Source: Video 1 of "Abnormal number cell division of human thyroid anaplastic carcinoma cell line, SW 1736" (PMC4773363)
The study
The authors film live SW1736 cells, a human thyroid anaplastic carcinoma line, in culture and follow individual cells over many hours. The cells were transfected by electroporation with a plasmid expressing green fluorescent protein fused to histone 2B (eGFP-H2B) and selected with G418. No drug treatment or comparison condition is described.

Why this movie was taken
It is the main time-lapse record in the article. Single panel: differential interference contrast (grey) shows the cell bodies, overlaid with eGFP-H2B fluorescence (green), which marks chromatin and so the nuclei. Cells were kept at 37 °C on a DeltaVision microscope with a ×20 objective. One image every 10 min; the caption gives 35 h 30 min in total, but the printed clock (h:min:s) runs from about 10:40 to 35:30 in the usable frames, so the file seems to cover only the later part. Scale bar 90 µm.

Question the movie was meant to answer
How do these cells and their chromatin behave over time, including whether and how any of them divide?

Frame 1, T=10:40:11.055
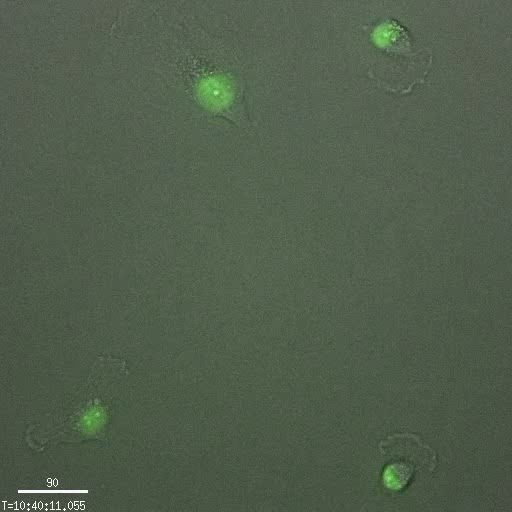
These are four well-separated anaplastic thyroid carcinoma cells, a cancer type known for abnormal chromosome numbers and variable nuclear size. In each cell, actin assembly pushes a thin lamella over the substrate, while adhesions and myosin contraction pull the thicker body along. H2B is a core histone built into nucleosomes, so eGFP-H2B reports where the chromatin is and how tightly it is packed. In a normal division, chromatin condenses, aligns on a bipolar spindle and separates into two equal sets before cytokinesis splits the cell. The recording tests whether these cells keep to that programme, hour by hour.

At present all four appear to be in interphase, since H2B fills rounded nuclei with no condensed chromosomes or metaphase plate. The two cells on the right have compact bodies and a single fan-like lamella, as polarised crawling cells do; the lower-left cell extends two lamellae in different directions, so its polarity seems unsettled. The upper-left cell is spread very thin, with granules, probably vesicles or other organelles, clustered beside its nucleus. That nucleus is roughly 50 µm across, clearly larger than the others, which suggests polyploidy, perhaps from an earlier failed division. Flattening could also widen it, and H2B brightness alone does not measure DNA content.

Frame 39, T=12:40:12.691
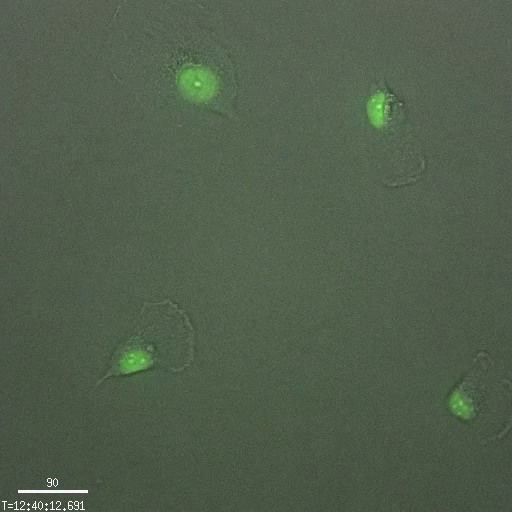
The cells spend these two hours migrating rather than dividing, and the lower-left cell settles its polarity. Its two competing lamellae first stretch it into a spindle shape. The trailing one then narrows to a tail while the leading one widens into a fan, probably as Rac-driven actin assembly wins at the front and Rho-driven myosin contraction pulls up the rear.

The three compact cells carry their nuclei roughly 90–125 µm, close to 1 µm/min, which is fast for an epithelial-derived cell and fits a mesenchymal-like, invasive state. The lower-right cell swings its lamella round as it turns, and the front has now split into two lobes. The large flat cell moves only about 25 µm, perhaps because its broad adhesion resists traction.

All four remain in interphase. The upper-right nucleus becomes oval, with one side flattened against the granule cluster, so cytoplasmic crowding or cytoskeletal force probably deforms it. The bright H2B spots, including the persistent one in the large nucleus, are probably dense heterochromatin rather than mitotic chromosomes.

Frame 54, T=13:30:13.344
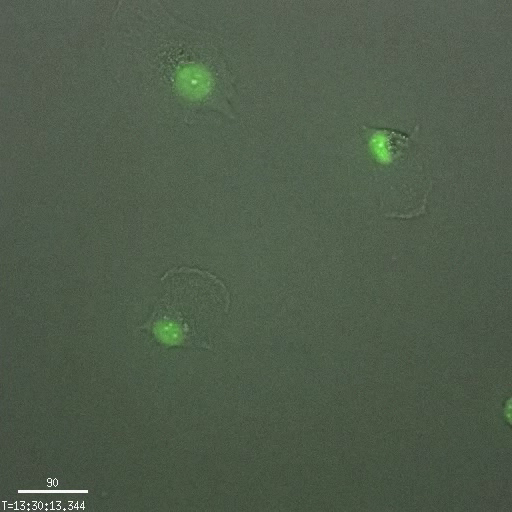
The cells keep crawling in interphase, and the two compact cells still in full view show how the rear is released. As the lower-left cell detaches its long tail, its nucleus changes from a stretched oval to nearly round, probably because tension along the cell's axis falls once the rear adhesions let go. Its fan stays in front, and the nucleus travels about 55 µm at roughly 1 µm/min.

The upper-right cell loses its pointed tail too, but its rear becomes a taut edge slung between two corners. This suggests contractile actomyosin pulling against two remaining adhesions, which may be why its nucleus slows in the last 20 min. The granule cluster still indents that nucleus. Its strong H2B signal probably reflects a thicker, compressed nucleus rather than mitosis, since the lamella stays spread and no chromosomes are distinct.

The large cell moves only about 6 µm while pushing out thin edges on different sides, so its protrusion produces little net travel. The lower-right cell is leaving the field, so its later fate may be lost.

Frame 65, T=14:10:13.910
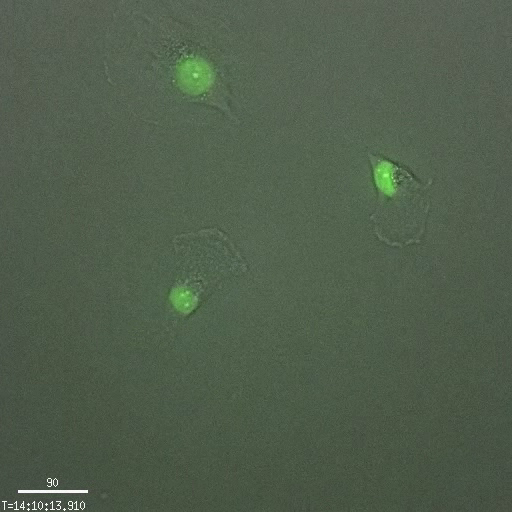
The cells keep crawling in interphase, and the compact cells now move front and rear almost in step. The lower-left cell pulls in both rear corners, leaving a rounded back around its nucleus. Front and nucleus each advance about 45–50 µm in 40 min, so adhesion release is probably keeping pace with protrusion. The granules lie between nucleus and lamella, as organelles often do in cells that migrate with the nucleus at the rear.

The upper-right cell's nucleus travels about 39 µm and speeds up in the last 20 min, as the taut rear edge tilts and one corner becomes a short tail. This fits the suggestion that rear adhesions had been holding it back. Its nucleus stays indented beside the granules.

The large cell's nucleus shifts only about 8 µm, though its thin edge spreads on the side opposite a persistent tapered tail, perhaps a weak polarity. Discrete H2B spots persist without chromosome condensation. The fourth cell has left the field, so its fate is unknown.

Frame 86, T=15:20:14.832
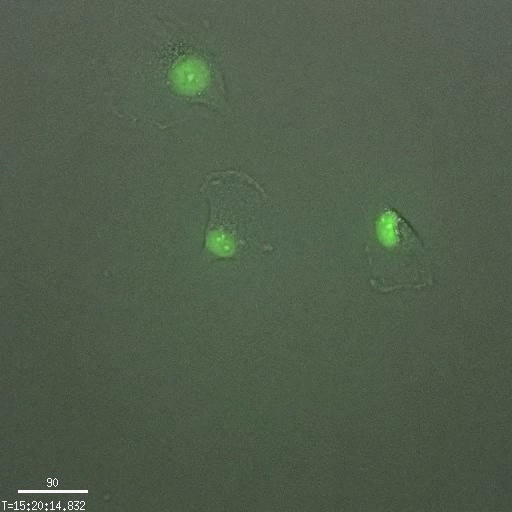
The lower-left cell steers by choosing between parts of its own front. Its broad lamella becomes notched into a forward lobe and a side lobe by 15:00; by 15:20 the forward lobe dominates, leaving only a small remnant beside the nucleus where the side lobe had been. Actin assembly and adhesion probably persist in one lobe while the other loses support and retracts. The nucleus still travels about 87 µm, roughly 1.2 µm/min, so this contest barely slows the cell.

The upper-right cell keeps its front advancing while dragging a pointed tail, which it retracts between 15:00 and 15:20, leaving a rounded rear. Its nucleus moves about 66 µm, with its largest step well before that release, so rear adhesions alone do not set its speed.

The large cell's nucleus shifts only about 6 µm as the tapered tail shortens and thin edges keep changing. All three cells stay in interphase: their H2B spots lie within intact, smooth-edged nuclei.

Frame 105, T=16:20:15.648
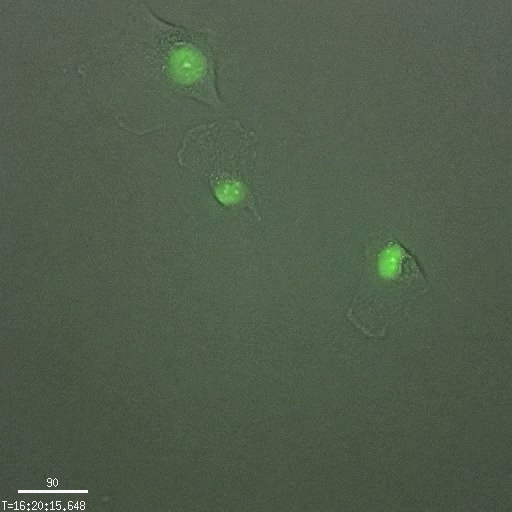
The lower-left cell now travels toward the large cell, recycling its lost side lobe as a rear anchor. The remnant first joins a taut rear edge and then becomes a thin tail. By 16:00 a second tail trails from the other rear corner; by 16:10 that one has retracted, so adhesions release one at a time. The fan and nucleus each advance about 65 µm, roughly 1.1 µm/min. The fan stops just short of the large cell's tapered tail, with no clear contact yet.

The upper-right nucleus moves about 34 µm by 15:50 but only about 9 µm afterwards, while its lamella keeps extending and narrows to one side. Protrusion has outrun the body's translocation, perhaps because a persistent corner beside the granules still holds.

The large cell draws its edge into concave arcs between two pointed extensions, suggesting contractile tension between adhesions, and its nucleus shifts about 14 µm. All three nuclei stay in interphase.

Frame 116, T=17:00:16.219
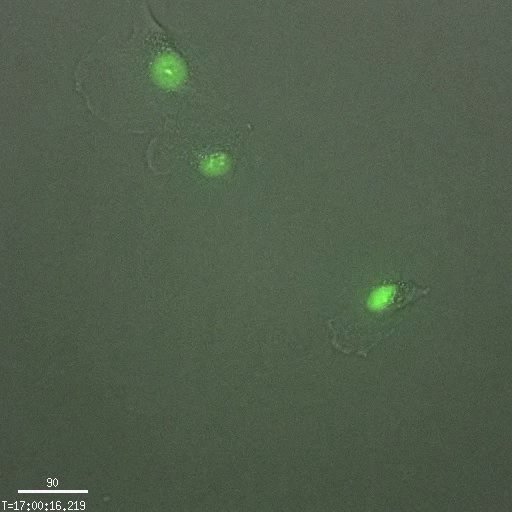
The lower-left and large cells now probably make contact, and each changes its movement. At 16:30 the smaller cell has lost its rear tail and its fan reaches the large cell's tapered extension, which is gone by 16:40. The large nucleus then shifts away, about 24 µm overall against 14 µm in the previous hour, while a broad, thin lamella spreads on the far side. The smaller cell's nucleus slows from about 15 to 7 µm per 10 min before partly recovering, and its front widens into a side lobe. This fits contact inhibition of locomotion, but chance retraction is possible and the cells' thin edges may overlap.

The upper-right cell's nucleus accelerates to about 19 µm in the last 10 min as the attachment above it releases. The corner beside the granules stays fixed, becoming a tail, so it was not the main restraint I suggested. This nucleus narrows, elongates along the tail and brightens, probably through compression; without distinct chromosomes, there is no clear sign of mitosis.

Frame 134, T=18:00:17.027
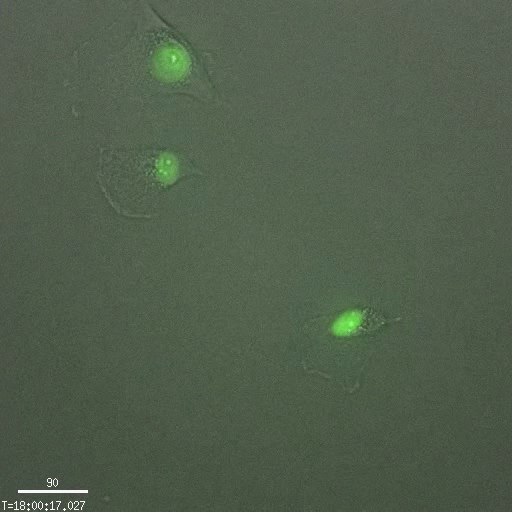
The contact between the smaller and large cells ends in separation, strengthening the case for contact inhibition of locomotion. The smaller cell gives up the front that faced its neighbour, and the side lobe grows into its only broad lamella by 17:30, turning it roughly 90°. Its granules shift from the neighbour-facing side of the nucleus to the new front, so polarity has been reset inside the cell, not just at its edge. The nucleus travels about 60 µm, slowing in the last 10 min as a tail trails behind it.

The large cell's nucleus moves only about 11 µm. The cell regrows a tapered extension toward the space just vacated, with concave edges that suggest tension.

The third cell's nucleus advances about 55 µm while its tail shortens, lengthens and shortens again, so the rear corner now releases in steps. The nucleus stays narrow and bright even when the tail is short, so tail tension alone does not explain its shape. The lamella remains spread, with no mitotic rounding, and all three cells remain in interphase.

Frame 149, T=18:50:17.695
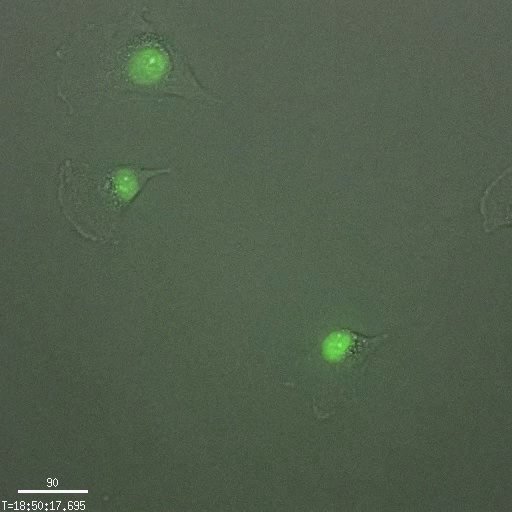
The large cell now turns its uneven spreading into real travel. Its nucleus barely moves for the first 10 min, then advances about 28 µm toward the broad lamella while the opposite tapered extension holds its place as a long tail, so the weak polarity seen earlier has probably strengthened.

The smaller cell keeps its new direction after contact. Its nucleus speeds from about 7 to 12–14 µm per 10 min as the rear edge tightens and the tail lengthens. The tail tip slips only intermittently, which suggests that traction from the front exceeds its hold.

The third nucleus advances about 32 µm and becomes nearly round by 18:30, even as a tail reappears. This supports the view that tail tension was not the sole cause of its shape. Its bright H2B spots lie within a smooth interphase nucleus beside a spread lamella, so this is not mitotic rounding.

A lamella enters beyond these cells, advancing roughly 1 µm/min. Without its nucleus in view, whether it belongs to the cell that left earlier is unknown.

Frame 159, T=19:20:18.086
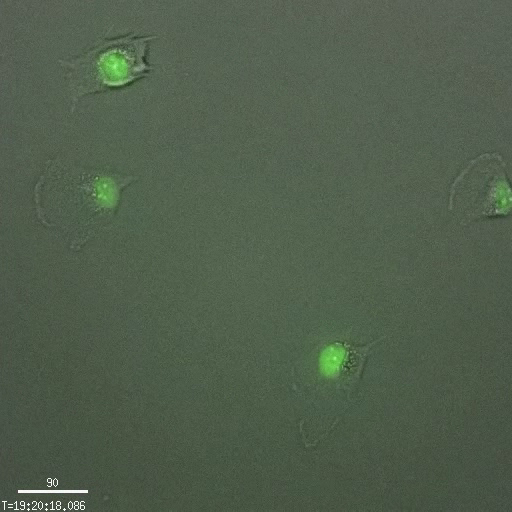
The large cell abruptly gives up its spread shape, possibly the start of mitotic rounding. From 19:10 to 19:20 its rear tail releases, its margin pulls in and thickens, and thin strands are left toward former adhesion sites. Its nucleus jumps about 27 µm, after only about 8 µm in each previous 10 min, so this is recoil of the whole body rather than steady crawling. The nucleus narrows from about 54 to 42 µm and its H2B signal brightens, as expected if the nucleus thickens or chromatin begins to condense. Distinct chromosomes are not resolved, so strong actomyosin contraction without mitosis, or early detachment, remains possible.

The smaller cell keeps migrating: its nucleus advances about 30 µm while its fan splits and the side lobe shrinks to a point. The third nucleus moves about 19 µm behind its narrow lamella. The entering cell now shows an H2B-labelled nucleus trailing its fan, with no sign of mitosis; its identity remains uncertain.

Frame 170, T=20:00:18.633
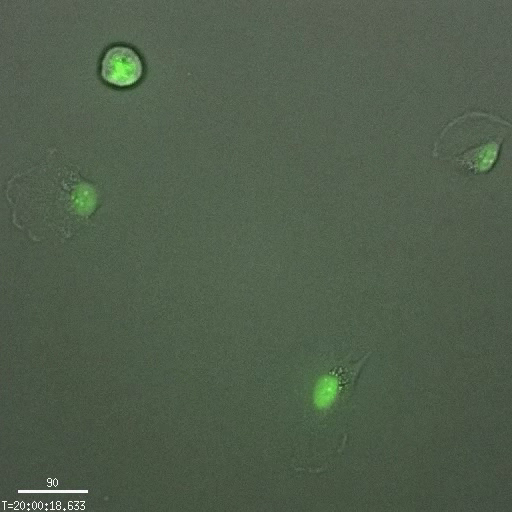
The large cell has entered mitosis, settling the earlier doubt: its sudden retraction was mitotic rounding. By 19:30 it has released its strands and become a smooth sphere, about 50 µm across, probably as adhesions disassemble and cortical actomyosin and internal pressure stiffen it. H2B no longer fills a smooth nucleus but forms bright, irregular clumps, as expected of condensed chromosomes, probably after nuclear envelope breakdown. The absence of blebs or scattered chromatin fragments argues against apoptosis.

The chromatin goes from a mass on one side at 19:30 to a lobed, then branched figure at 20:00, without forming a single plate. This could be ordinary prometaphase or a tilted plate, but arms in several directions also fit a multipolar spindle, plausible if a polyploid cell has extra centrosomes. Spindle poles are unlabelled.

The other three cells keep crawling in interphase. The smaller cell retracts its tail as its fan broadens; the entering cell's nucleus covers about 54 µm.

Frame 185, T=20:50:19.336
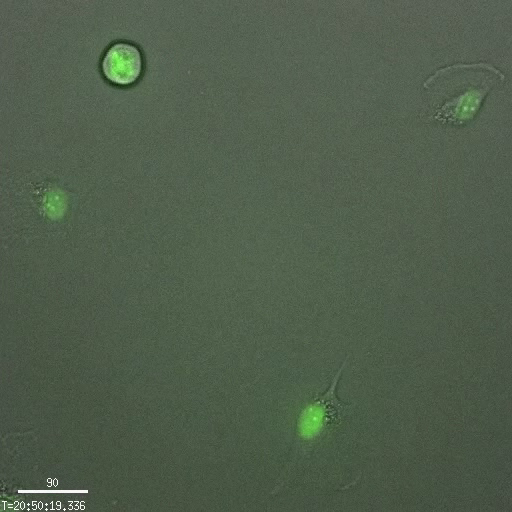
The large cell remains in mitosis about 80 min after rounding, and its chromosomes now hold a steady multi-armed arrangement. The condensed H2B mass is four-cornered at 20:00, then draws in between the corners. From about 20:30 to 20:50 its three or four arms keep nearly the same shape and orientation, and the cell stays a sphere about 50 µm across with no furrow. A figure that persists this long looks less like chromosomes still wandering in prometaphase and more like several plates joined at the centre, as expected when chromosomes line up between more than two spindle poles. A tilted or incompletely aligned bipolar spindle remains possible, since the poles are unlabelled. In many cultured human cells anaphase begins within an hour of prometaphase, so a few unattached kinetochores are probably keeping the spindle checkpoint active.

The three neighbours continue crawling in interphase. The upper-right cell's nucleus covers about 70 µm, roughly 1.4 µm/min, as its fan reshapes into a broad arc. The smaller cell's nucleus hardly moves for 20 min, then advances about 10 µm per 10 min as its front leaves view. The third cell's nucleus moves about 42 µm while its tail narrows and persists, still resisting traction. Another H2B-labelled cell is entering at the lower left.

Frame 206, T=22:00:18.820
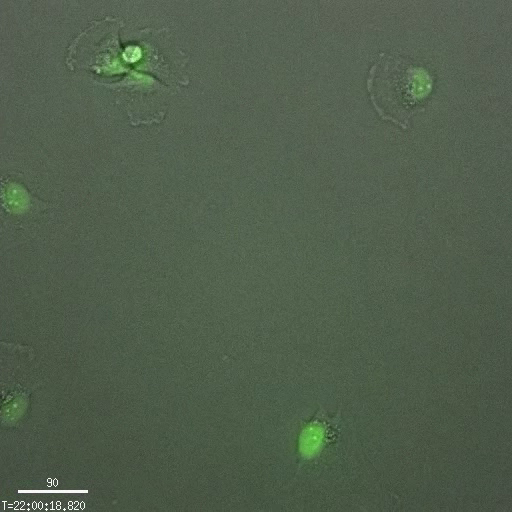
The large cell leaves its prolonged mitosis and divides in several directions at once, strongly supporting the multipolar spindle suspected earlier. At 20:50 the chromatin is still one figure in a round cell; at 21:00, about 90 min after rounding, H2B already lies in at least four separate masses and the sphere has become a knobbly, multi-armed body. Anaphase and the first furrowing therefore both took place within one 10 min interval and were not seen directly. Probably several poles pulled chromosomes apart and furrows formed between them. One mass is clearly larger than the others at 21:00, so chromosome shares are likely unequal, though overlap could exaggerate this.

The violent blebbing could suggest apoptosis, but the lobes draw into a compact, furrowed cluster by 21:30–21:40 as lamellae appear, and these spread in at least three directions by 22:00, so much of the progeny is alive and re-adhering. H2B becomes more diffuse in the flattening bodies, as expected when chromatin decondenses. One bright body, about 24 µm across, stays round: a late-spreading daughter or a dying one. Completed abscission cannot be judged, so some furrows may yet regress.

The other cells remain in interphase. The upper-right cell swings its fan sideways and its nucleus covers about 66 µm; the third cell's long tail finally retracts.

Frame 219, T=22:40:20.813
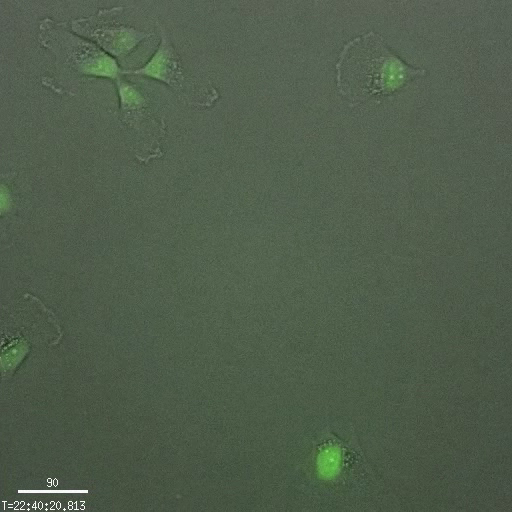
The multipolar division now resolves into four H2B-containing bodies, implying a probably tetrapolar spindle. The bright round body flattens between 22:10 and 22:20 and becomes the upper of the four, so it was a late-spreading daughter rather than a dying cell. H2B dims and fills each central region more evenly as the bodies flatten, consistent with chromatin decondensing as nuclei re-form. The upper nucleus is faintest, but thickness also affects brightness, so unequal chromosome shares remain unproven.

The daughters pull away from one another, each extending a lamella outward with granules between nucleus and front. Opposite nuclei are now about 70–75 µm apart, and a clear gap has opened between the upper and right bodies. Thin processes still meet at the centre, probably intercellular bridges stretched by traction; abscission is unconfirmed, and fusion remains possible.

The upper-right cell forms a tail as its nucleus travels about 38 µm. All other visible nuclei remain in interphase, while the smaller cell is leaving view.

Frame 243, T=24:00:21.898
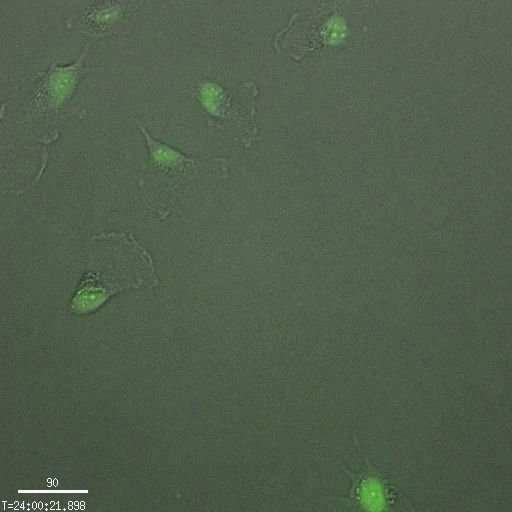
The multipolar division now yields four migrating bodies, at least two of them apparently free, so cytokinesis is largely succeeding rather than regressing into one multinucleate cell. The right daughter's connection is gone by 22:50. The lower daughter remains tethered to the left one until about 23:00, then shortens that process into its own tail. Traction probably helped thin and break these bridges, though abscission machinery is unlabelled. The left daughter's tail still reaches toward the upper one, so a connection there is not excluded. In another human cancer line, daughters of multipolar segregation often fuse again (PMC13267767); none does so here.

Opposite nuclei are now roughly 190 µm apart. H2B shows smooth nuclei with discrete spots, consistent with interphase chromatin organisation. The total H2B signal is similar in the left and right nuclei, about two-thirds as much in the lower one and one-third in the upper one. Unequal chromosome inheritance would predict this, but the overlay is not calibrated and thickness or focus could contribute. The lower daughter slows after 23:30 as its front divides into two lobes and its tail lengthens again.

The cell that entered at lower left advances its nucleus about 118 µm, fastest between 23:20 and 23:50, while its fan swings toward the daughters. No other visible cell enters mitosis.

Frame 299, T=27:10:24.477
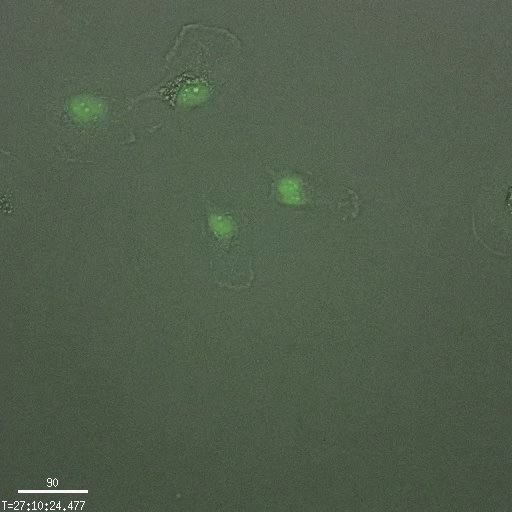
The last visible link between the daughters now breaks. At 24:10 a thin strand runs the whole way from the left daughter to the upper one; by 24:20 it is gone, so all four have separated, and the upper one crawls out of view by about 25:30. The three still visible remain alive and in interphase about 6 h after the multipolar division. The left daughter spreads broadly and moves its large, dim nucleus only about 40 µm net, while the lower and right daughters crawl about 115 and 155 µm. Greater size and adhesion might slow the left one, but one interval cannot show that. Similar-looking nuclei do not establish balanced chromosome sets, and longer-term survival remains open.

The cell from the lower left shows a second probable case of contact inhibition of locomotion. Its nucleus covers about 90 µm by 24:30, when its fan nears the lower daughter's; by 25:00 its fan faces away, a tail points toward that daughter, and travel slows to about 1 µm/min. It then passes between the left and lower daughters, its granules and fan reorienting again. The lower daughter also redirects its fan downward, away from its sister.

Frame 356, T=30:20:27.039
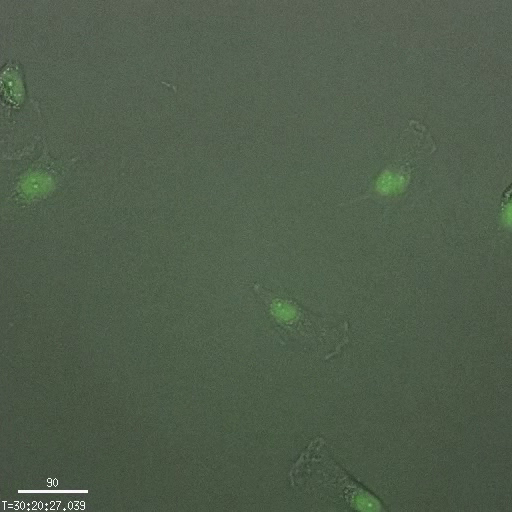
The left daughter, sluggish until now, starts to crawl, so size and adhesion have not fixed her speed. Her nucleus barely moves until 28:10, then covers about 110 µm in 130 min as her front forms away from the open field.

The other two daughters steer by lobe choice. By 28:40 both fronts have split; one lobe then wins, turning the lower daughter toward the right and the right daughter upward. The right daughter's nucleus slows from about 1.1 to 0.5 µm/min as she turns and develops a cleft, deepest around 28:50. It then fills out, yet a shallow indentation is still there at 30:20. H2B stays diffuse with discrete spots throughout, so this is not chromosome condensation. Cytoskeletal force during the turn could bend the nucleus, but a nucleus re-formed in two joined parts after the abnormal division would look similar.

The cell that passed between the sisters loops around the left daughter at roughly 1.8 µm/min. By 30:20 its fan nears her, but contact is unclear.

All visible nuclei remain in interphase about 9 h after the multipolar division. The three visible daughters are viable, though chromosome content and future division remain unknown. Another H2B-labelled cell enters from below.

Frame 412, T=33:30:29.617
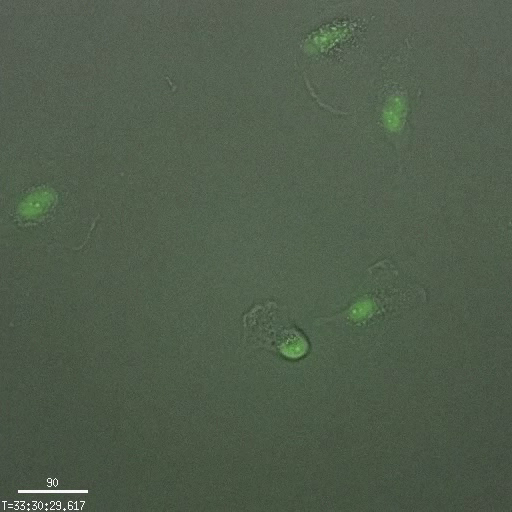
The cell that entered from below twice redirects its front near the lower daughter, a pattern consistent with contact inhibition of locomotion, though overlap of their thin edges is unresolved. By 31:20 its fan has moved away to one side, leaving a tail toward her; after approaching again at 32:20 it repolarises leftward, then passes behind her at about 2.2 µm/min. Its thick, rounded rear suggests contraction after adhesion release, not mitotic rounding, because its front remains spread.

A granule-rich cell entering from above behaves differently. Its broad fan reaches the right daughter's front at about 33:00 and the two edges overlap, one arc of the fan passing on each side of her. Its nucleus keeps coming, from about 160 to 130 µm from hers by 33:30, so contact does not promptly turn it away.

The left daughter makes little headway but regrows a front toward the open field after the looping cell leaves, so her crawl did not persist. The lower daughter turns upward and splits her front again.

The right daughter's nucleus shows two lobes again from about 31:20, before the granule-rich cell arrives, and later elongates. A cleft that returns in the same nucleus could reflect cytoskeletal force, a weak envelope or two joined parts. About 12 h after the multipolar division, the three visible daughters remain in interphase.

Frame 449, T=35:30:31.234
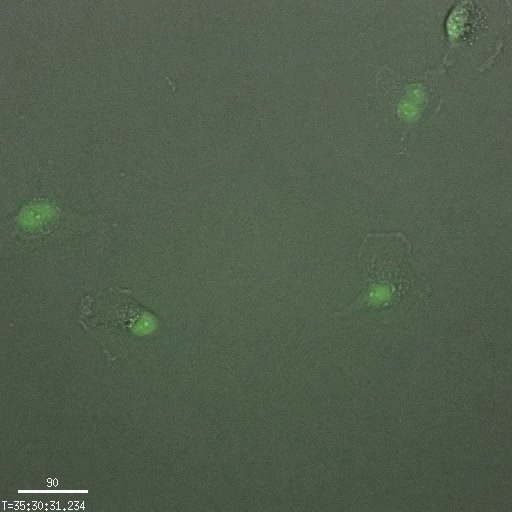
The recording ends with three visible daughters of the multipolar division alive and in interphase about 14 h after cleavage, with no second division among them. This establishes short-term survival, not balanced chromosomes or lasting proliferation; in another human cancer line most progeny of multipolar segregation die in a later cycle, though a minority stay viable (PMC13267767).

The right daughter's nucleus stretches to nearly 60 µm by 34:10–35:00 and is most deeply constricted at 34:40–35:00, then shortens a little, still in two lobes. H2B remains diffuse, so this is not chromosome segregation. The granule-rich cell keeps approaching until about 34:00, with its fan overlapping her front. Only after 34:30 does it swing its fan to the far side and pull away, trailing a thin strand to her edge by 34:50. This delayed turn fits contact inhibition of locomotion only loosely. Her deepest constriction coincides with the strand, so its pull may add to the deformation, but the lobing began hours earlier and needs another origin.

The cell from below flattens out of its thick shape by 34:30, supporting contraction rather than mitotic rounding. Its split front becomes a broad fan again, carrying the nucleus about 190 µm at an uneven 0.6–3.5 µm/min. The lower daughter resolves her two lobes into one front, yet her nucleus moves only about 30 µm, perhaps held by the persistent tail.

